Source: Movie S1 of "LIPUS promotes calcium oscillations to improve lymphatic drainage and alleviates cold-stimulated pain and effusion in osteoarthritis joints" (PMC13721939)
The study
The authors study cold exposure, low-intensity pulsed ultrasound (LIPUS) and lymphatic drainage in a mouse model of knee osteoarthritis, and image cultured lymphatic endothelial cells at different temperatures, with or without LIPUS.

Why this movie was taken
It is the 37 °C condition, to be compared with cells at 33 °C with or without LIPUS. The cells are SVEC4-10, a mouse lymphatic endothelial cell line, loaded with the calcium indicator Fluo-4 AM (green, brighter when intracellular calcium rises) and filmed live on an inverted fluorescence microscope with a temperature-controlled chamber. Single panel. The printed clock runs from 00:00 to 20:10, read as minutes:seconds, in line with the stated 20 min observation. Two white circles mark fixed positions; the paper does not explain them. No scale bar.

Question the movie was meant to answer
At 37 °C, does the calcium signal of individual cells change over time, and if so in which cells, how often and by how much?

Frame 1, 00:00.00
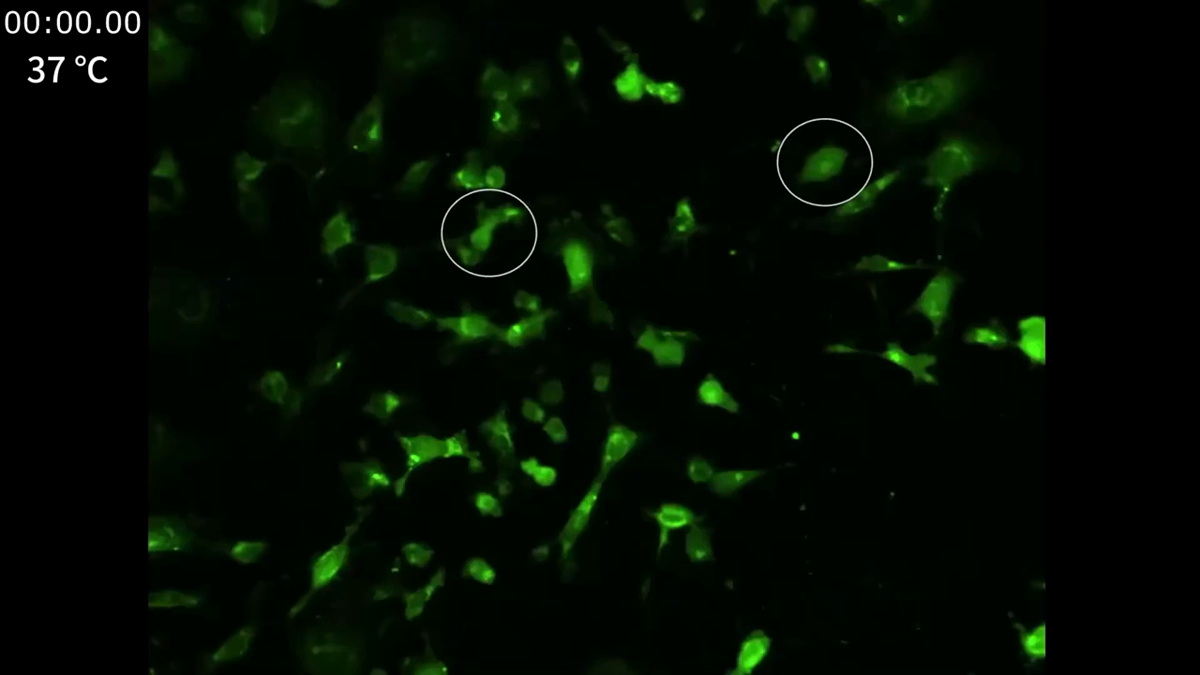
These are mouse lymphatic endothelial cells, the cell type that lines lymphatic vessels, grown here without the vessel, flow or muscle coat. Human dermal lymphatic endothelial cells at rest hold cytosolic calcium near 45 nM, and a flow step raises it briefly through release from the endoplasmic reticulum plus entry through store-operated channels (PMC4385995); pumps into the reticulum and out across the plasma membrane restore the low level. In other endothelia, TRPV4 and Piezo1 also admit calcium in response to warmth or mechanical force, and the resulting signals feed into nitric oxide production, junctions and motility. The experiment asks how much spontaneous calcium activity the cells show at 37 °C, as a reference for cooling and ultrasound.

At the start, the cells form a sparse, uneven population rather than a closed endothelial sheet: many are spindle-shaped or send out thin processes, some touch in short chains, and others are rounded, probably poorly spread or stressed. Fluo-4 intensity differs widely between neighbours, and both circled sites hold cells of moderate signal. Because Fluo-4 is not ratiometric, these differences mix calcium with dye loading and cell thickness, and the small bright spots beside some nuclei may be dye trapped in organelles. One frame therefore gives each cell's baseline, not whether it is signalling.

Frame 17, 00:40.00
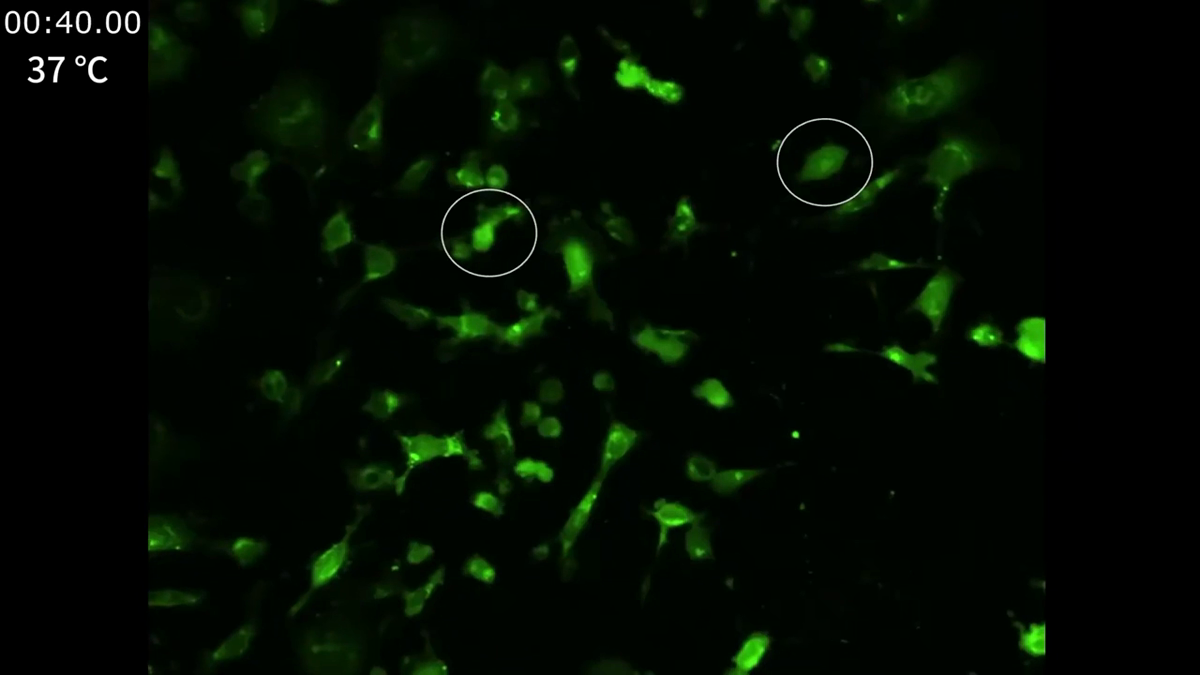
One cell in the left circle probably starts a calcium rise at the end of this interval. Its total Fluo-4 signal is about half as high again at 00:40 as at 00:08, mainly in the cell body, while most neighbours keep their baseline. The cells are shown afresh only every 16–32 s, so the rise took anything up to 32 s and its true speed is unknown. A local rise on this time scale fits release from the cell's own endoplasmic reticulum through IP3 receptors, or a brief opening of plasma-membrane channels; the movie cannot separate them. No wave reaches the adjoining cells, which argues against a field-wide trigger or a change in illumination. The cell body also becomes rounder, but rounding only redistributes dye and should not add much to the cell's total signal, so thickness is unlikely to be the whole explanation. Whether the signal falls again will help decide.

The cell in the right circle stays at baseline, so activity is not synchronous. Several rounded cells shift or change outline with no comparable jump in signal, probably because they are loosely attached, so their small intensity changes are not good evidence of calcium signalling.

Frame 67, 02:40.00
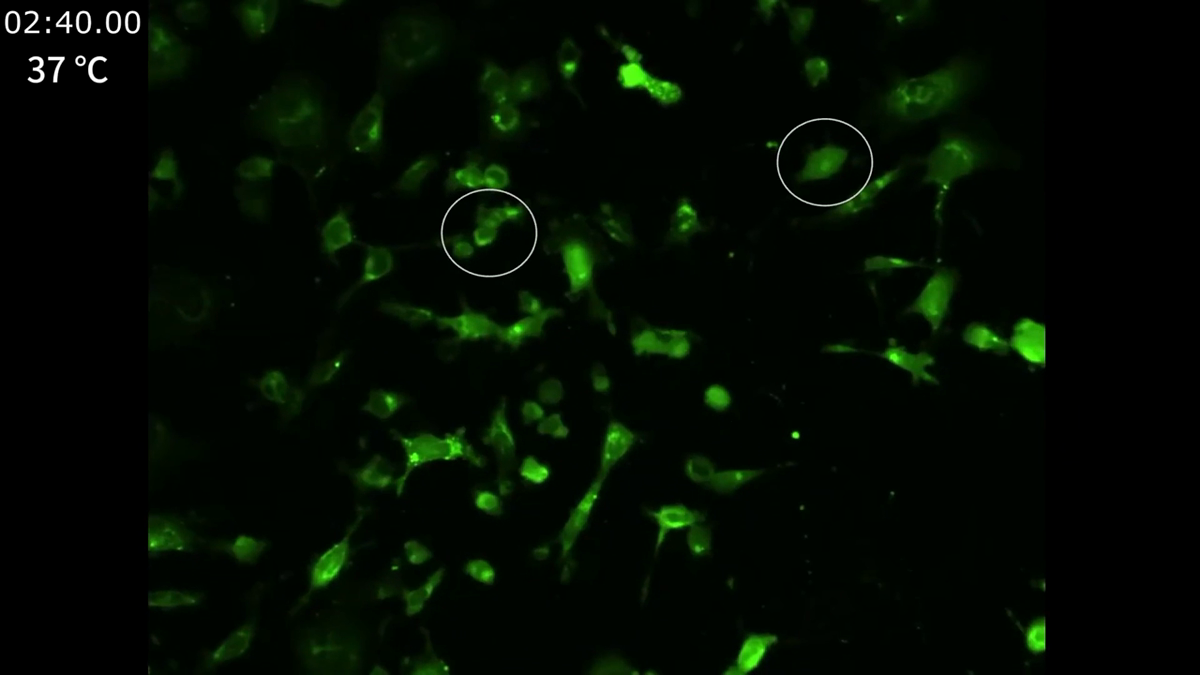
The left-circled cell completes a brief calcium transient: its Fluo-4 signal, high at 00:40, is back near baseline in the next view at 00:56. Only one view catches it high, so rise and fall together take less than about 48 s. SERCA pumps returning calcium to the endoplasmic reticulum and plasma-membrane pumps expelling it probably drive the fall. This reversal strengthens the earlier reading, because the cell body stays compact while its total signal drops by about a third; dye leakage or bleaching would not follow such a rise either. At the peak the whole cell body lights up, whereas later its centre is dim inside a brighter rim, perhaps because calcium had also risen in the nucleus. No second rise appears there by 02:40, and the right-circled cell remains at baseline.

A second cell becomes active at the end of the interval. The lobed cell of the upper cluster dims as it shrinks until about 01:36, then brightens across its body and blebs at 02:40, its total signal up about 30% since 02:08 with almost no change in area, while its speckled partner stays steady. A calcium rise is probable, because thickening would not raise the total so much. Elsewhere a few rounded cells keep changing shape, one lobed cell becoming nearly spherical, without a clear transient. Spontaneous activity is sparse and not synchronous.

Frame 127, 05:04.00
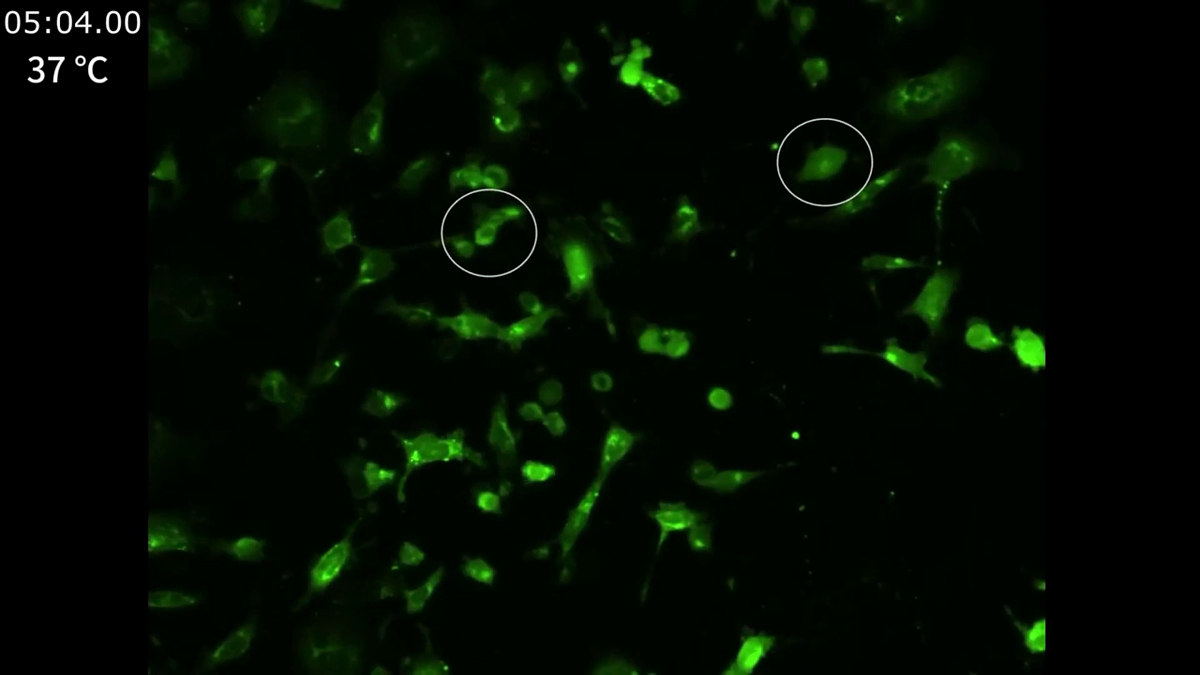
The left-circled cell now signals repeatedly: its total Fluo-4 signal more than doubles at 02:56 and is near baseline by 03:20, then rises by about half at 04:08, is part-way down at 04:40 and near baseline by 05:04. With the event at 00:40, that makes three rises, about 2.3 and then 1.2 minutes apart, too few to establish a rhythm. The first and third are similar in size and the second is the largest, so there is no steady run-down of the stores, though peaks may be missed between views. In many non-excitable cells, such repeats come from cycles of IP3-receptor release, SERCA refilling and Orai entry; that is probable here but untested. As before, its dim centre fills in during each rise, consistent with calcium reaching the nucleus. Its touching neighbours do not follow, and the right-circled cell stays at baseline.

Other cells have their own rises. The lobed cell of the upper cluster stays raised until 03:52 and drops by 04:08, still budding rounded lobes. The compact blebbing cell lower down gains about a quarter in total signal at 03:20 and loses it by 04:40. The cell whose thin process points at the left-circled group brightens by about a third at 03:20 and is back by 04:08. This follows the circled cell's largest transient, but one coincidence cannot show that a signal was passed along the process. A blocky cell becomes two-lobed, probably by blebbing or contraction.

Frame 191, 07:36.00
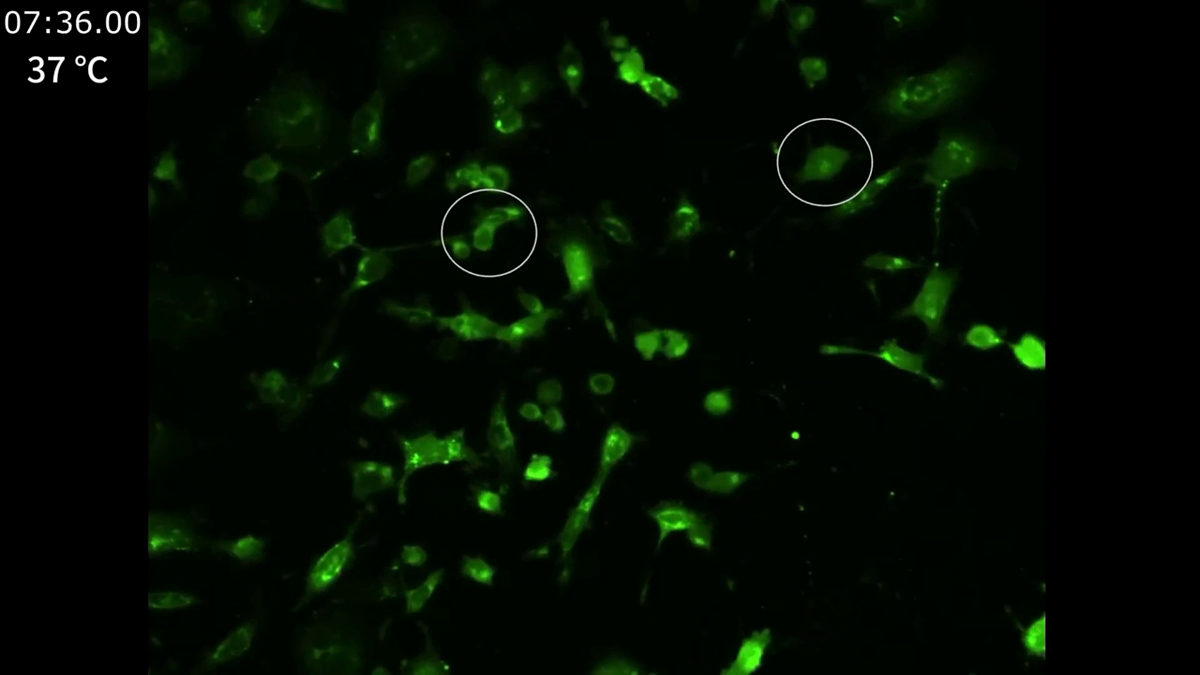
The left-circled cell shows no rise comparable to its earlier ones. Around 06:56 its body lengthens, its dim centre fills and its total Fluo-4 signal goes up by only about a tenth for one view, so a small transient and a shape change both fit; a pulse shorter than the 16–32 s between views could have been missed. Three rises followed by a quieter stretch fit irregular bursts better than a fixed rhythm, perhaps because store release stays below threshold.

The right-circled cell dims by about 15% between 05:20 and 06:56, while other spread cells lose only 1–2%. Bleaching of the whole field therefore cannot explain it; a slow fall in its calcium, or dye loss from this cell, is more likely.

Shape changes dominate elsewhere. One bright, compact cell grows rounded lobes by about 06:08 and keeps remodelling them, as expected when actomyosin pressure pushes membrane off a weakened cortex; stress or early death could also cause such blebbing. The lobed cell of the upper cluster keeps extending blebs without the strong brightening it showed earlier. A compact cell to the blebbing cell's left flattens into a broader, dimmer one, probably because spreading thins the dye path, and another cell withdraws its long process. Calcium can drive contraction, but no clear Fluo-4 jump precedes these events.

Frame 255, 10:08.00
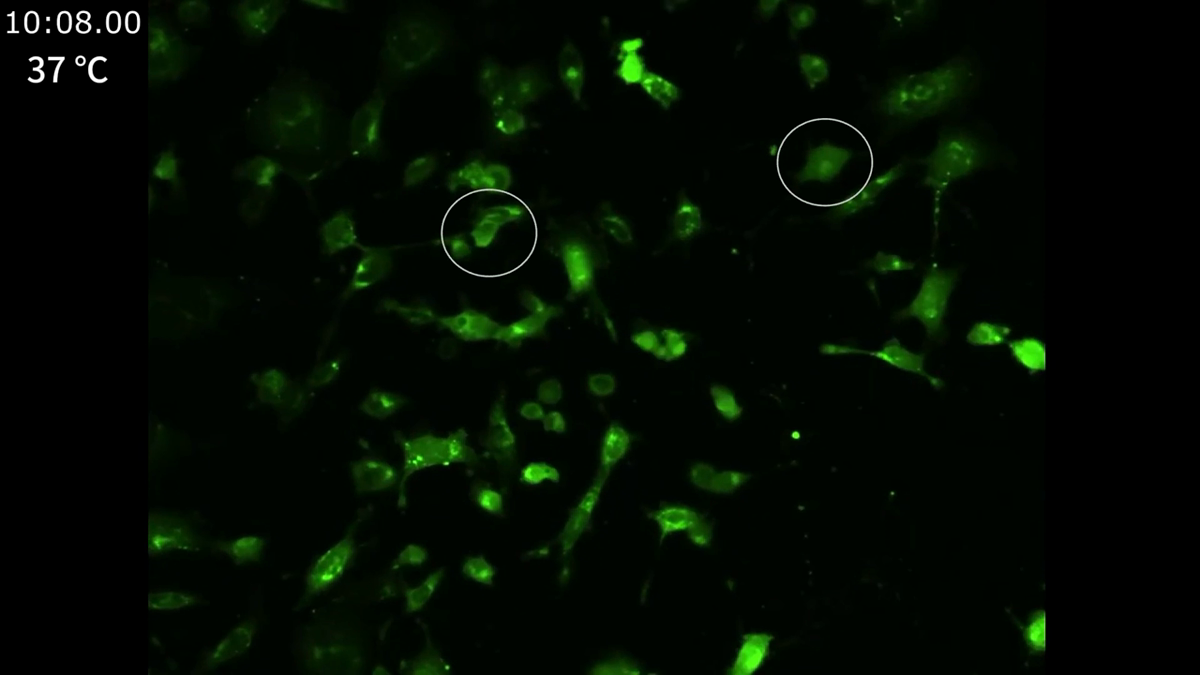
The lobed cell of the upper cluster now produces the strongest new signal. Its Fluo-4 signal begins to climb by 08:56 and by 09:36 its total is about 40% above the 08:40 level, where it remains at 10:08. Its blebs roughly double in brightness while their area hardly changes, its cell body brightens too, and its speckled partner stays level. Thickening would move dye rather than add signal, so a prolonged calcium rise is probable, through sustained entry or failing pumps in a stressed cell. In blebbing carcinoma cells, STIM–Orai1 entry raises calcium inside expanding blebs (PMC7817837); the same route is only a guess here, since these blebs brighten without growing and the body is near the top of the display range.

The left-circled cell is still without a fourth transient. Its rim and lower end look brighter around 08:48 to 09:20, but its total signal stays level while its body contracts and its outline turns from rounded to angular, so this is shape rather than calcium. The quiet stretch favours irregular bursts. The right-circled cell holds its lowered level.

The blebbing cell below keeps forming lobes, then becomes elongated and bent by 10:08, and a rounded cell to its right stretches out. Such remodelling shows active cortical forces, still without a preceding calcium jump in those two cells.

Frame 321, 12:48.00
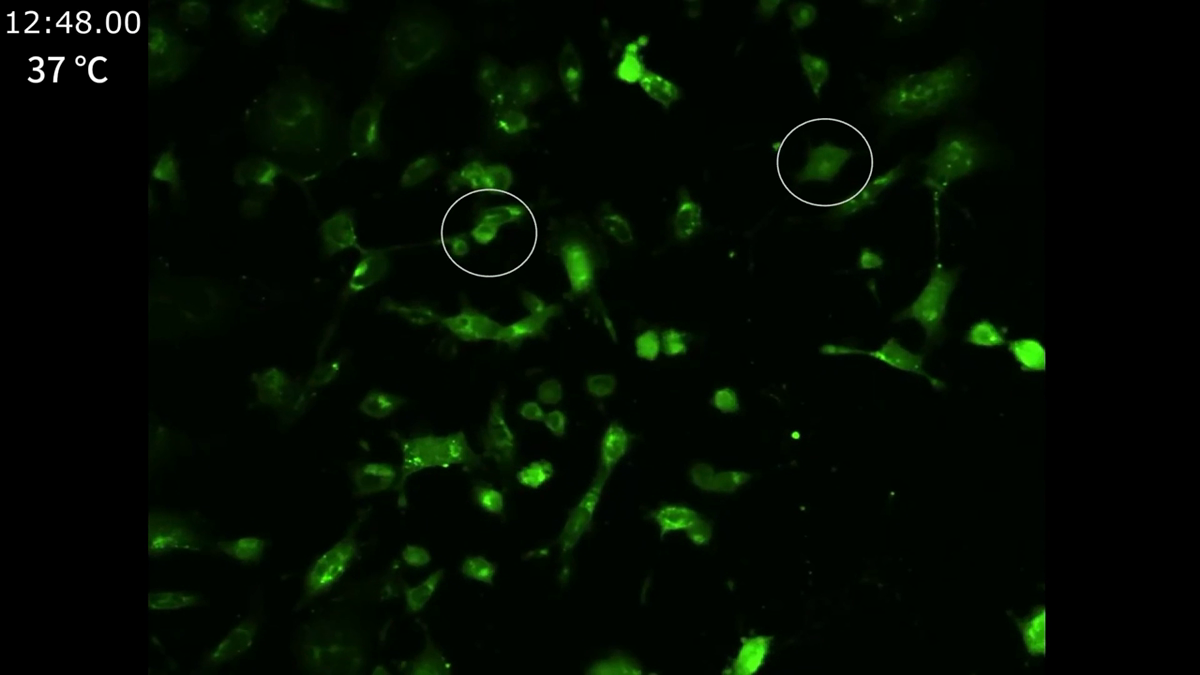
The lobed cell of the upper cluster keeps its calcium signal raised but not constant: its total Fluo-4 signal sags by 11:28, returns to its peak by 12:08 and is falling slightly again by 12:40, never reaching the level it had at 08:40. Its blebs brighten and dim with its body. Renewed entry or release on top of a raised baseline is probable, because its projected area changes far less than the signal.

Elsewhere contraction and rounding dominate. Below the right circle, a small spread cell has pulled in its processes by the view at 10:40 and stays compact, while a spindle-shaped cell further down rounds more gradually by about 11:28. Actomyosin contraction with loss of adhesion probably drives both. Neither shows a clear Fluo-4 jump, although a calcium pulse shorter than the 16–32 s between views could have triggered the faster retraction unseen.

The lobed pair nearby separates by about 11:00, touches again by 11:52, then parts once more. This reversibility suits two motile, blebbing bodies better than a completed division, though an earlier division cannot be excluded.

The left-circled cell lengthens and its centre fills slightly around 10:40–11:28, but its total signal stays level, so its quiet stretch continues. The right-circled cell drifts down by about a tenth without a transient.

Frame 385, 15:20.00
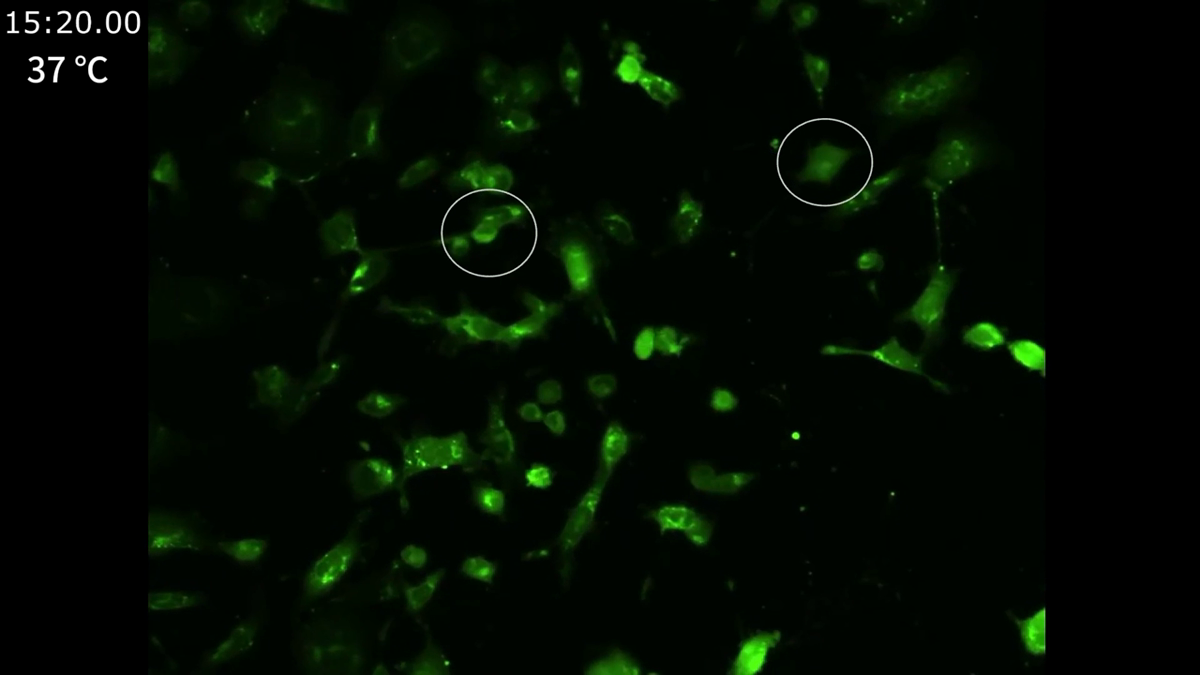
The compact blebbing cell has its clearest calcium-like event. Its lobes merge and its total Fluo-4 signal rises by about 30% in one step at 13:20, is still high at 13:52 and is back by 14:16, after which the cell shrinks to a smaller, ragged body by 15:20. Its area grows only about a tenth at the peak, and much of it reaches the top of the display range, so the real rise was larger. Thickening alone should leave the total signal unchanged, so a transient calcium rise is the better reading; it may have driven the later contraction, but that order is the only evidence.

The long rise in the upper cluster ends: the lobed cell and its blebs dim by 12:56 and settle near their earlier level, so its raised phase lasted about four minutes and was reversible. That argues against simple dying with failed calcium control.

The left-circled cell remains quiet: its body lengthens and shortens again and its centre changes with it, but its total signal is flat. The right-circled cell holds a low level and then turns up by about a tenth at 15:20, with no sharp pulse. The lobed pair touches and partly separates again; one cell becomes a smooth oval while its partner extends ragged processes, supporting two independently moving cells.

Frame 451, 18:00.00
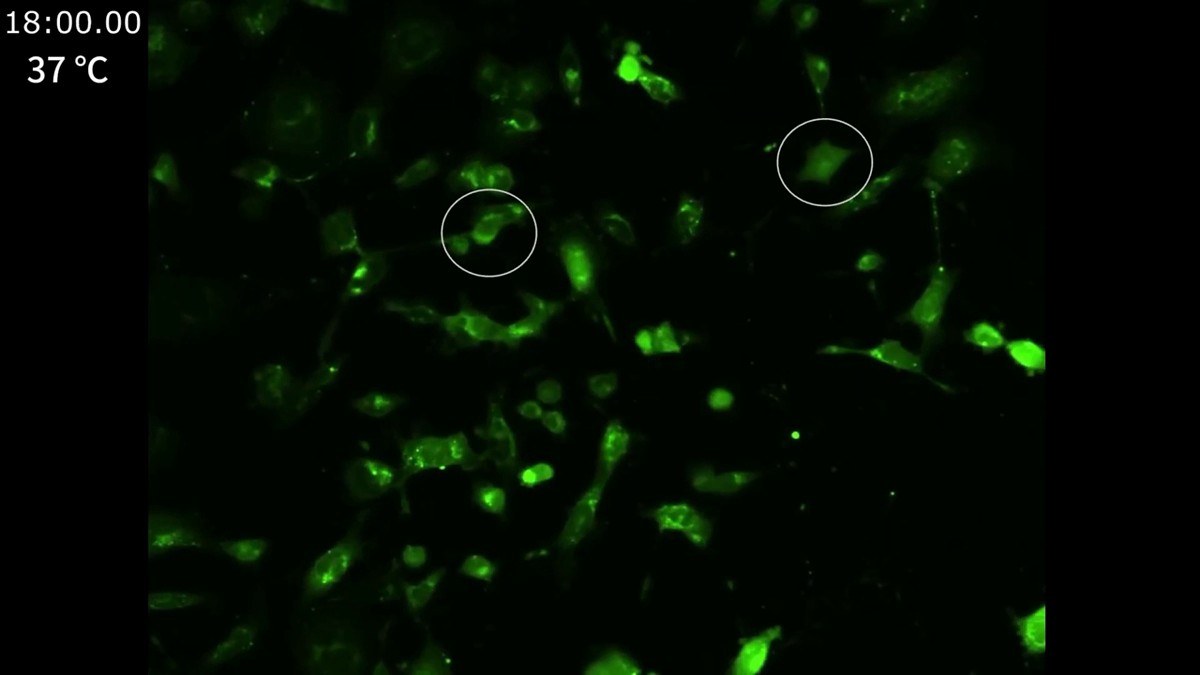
The right-circled cell begins slow calcium-like changes. From its low level around 14:40 its total Fluo-4 signal rises by about a fifth to a broad maximum near 15:52, sinks part-way by 16:56 and is climbing again by 17:36–18:00, while other spread cells stay level. Focus, lamp or bleaching would have changed those cells too. Minutes-long waves of this size, with the whole cell body changing together, fit slow shifts in entry and pumping better than sharp store release; the cell also spreads and becomes more angular, which could add a little. No neighbour follows, so there is no sign of a shared trigger.

The left-circled cell stays in its quiet phase, now about 13 minutes after its last clear transient. It lengthens slightly and the boundary between rim and centre softens, but its total signal is flat; a short pulse between views remains possible.

Cortical remodelling continues in the rounded cells. The compact blebbing cell extends to one side by 16:16, then becomes two smooth, unequal lobes by 16:40 and keeps that form to 18:00. A large, lasting bleb with a constricted neck is probable; division is less likely given its earlier irregular blebbing, but the dye does not show chromosomes. Its smaller lobe is brighter, which greater thickness or locally raised calcium could explain. In the lobed pair, the oval cell rounds up against its partner by 16:16, and they remain in contact, without a separable calcium jump.

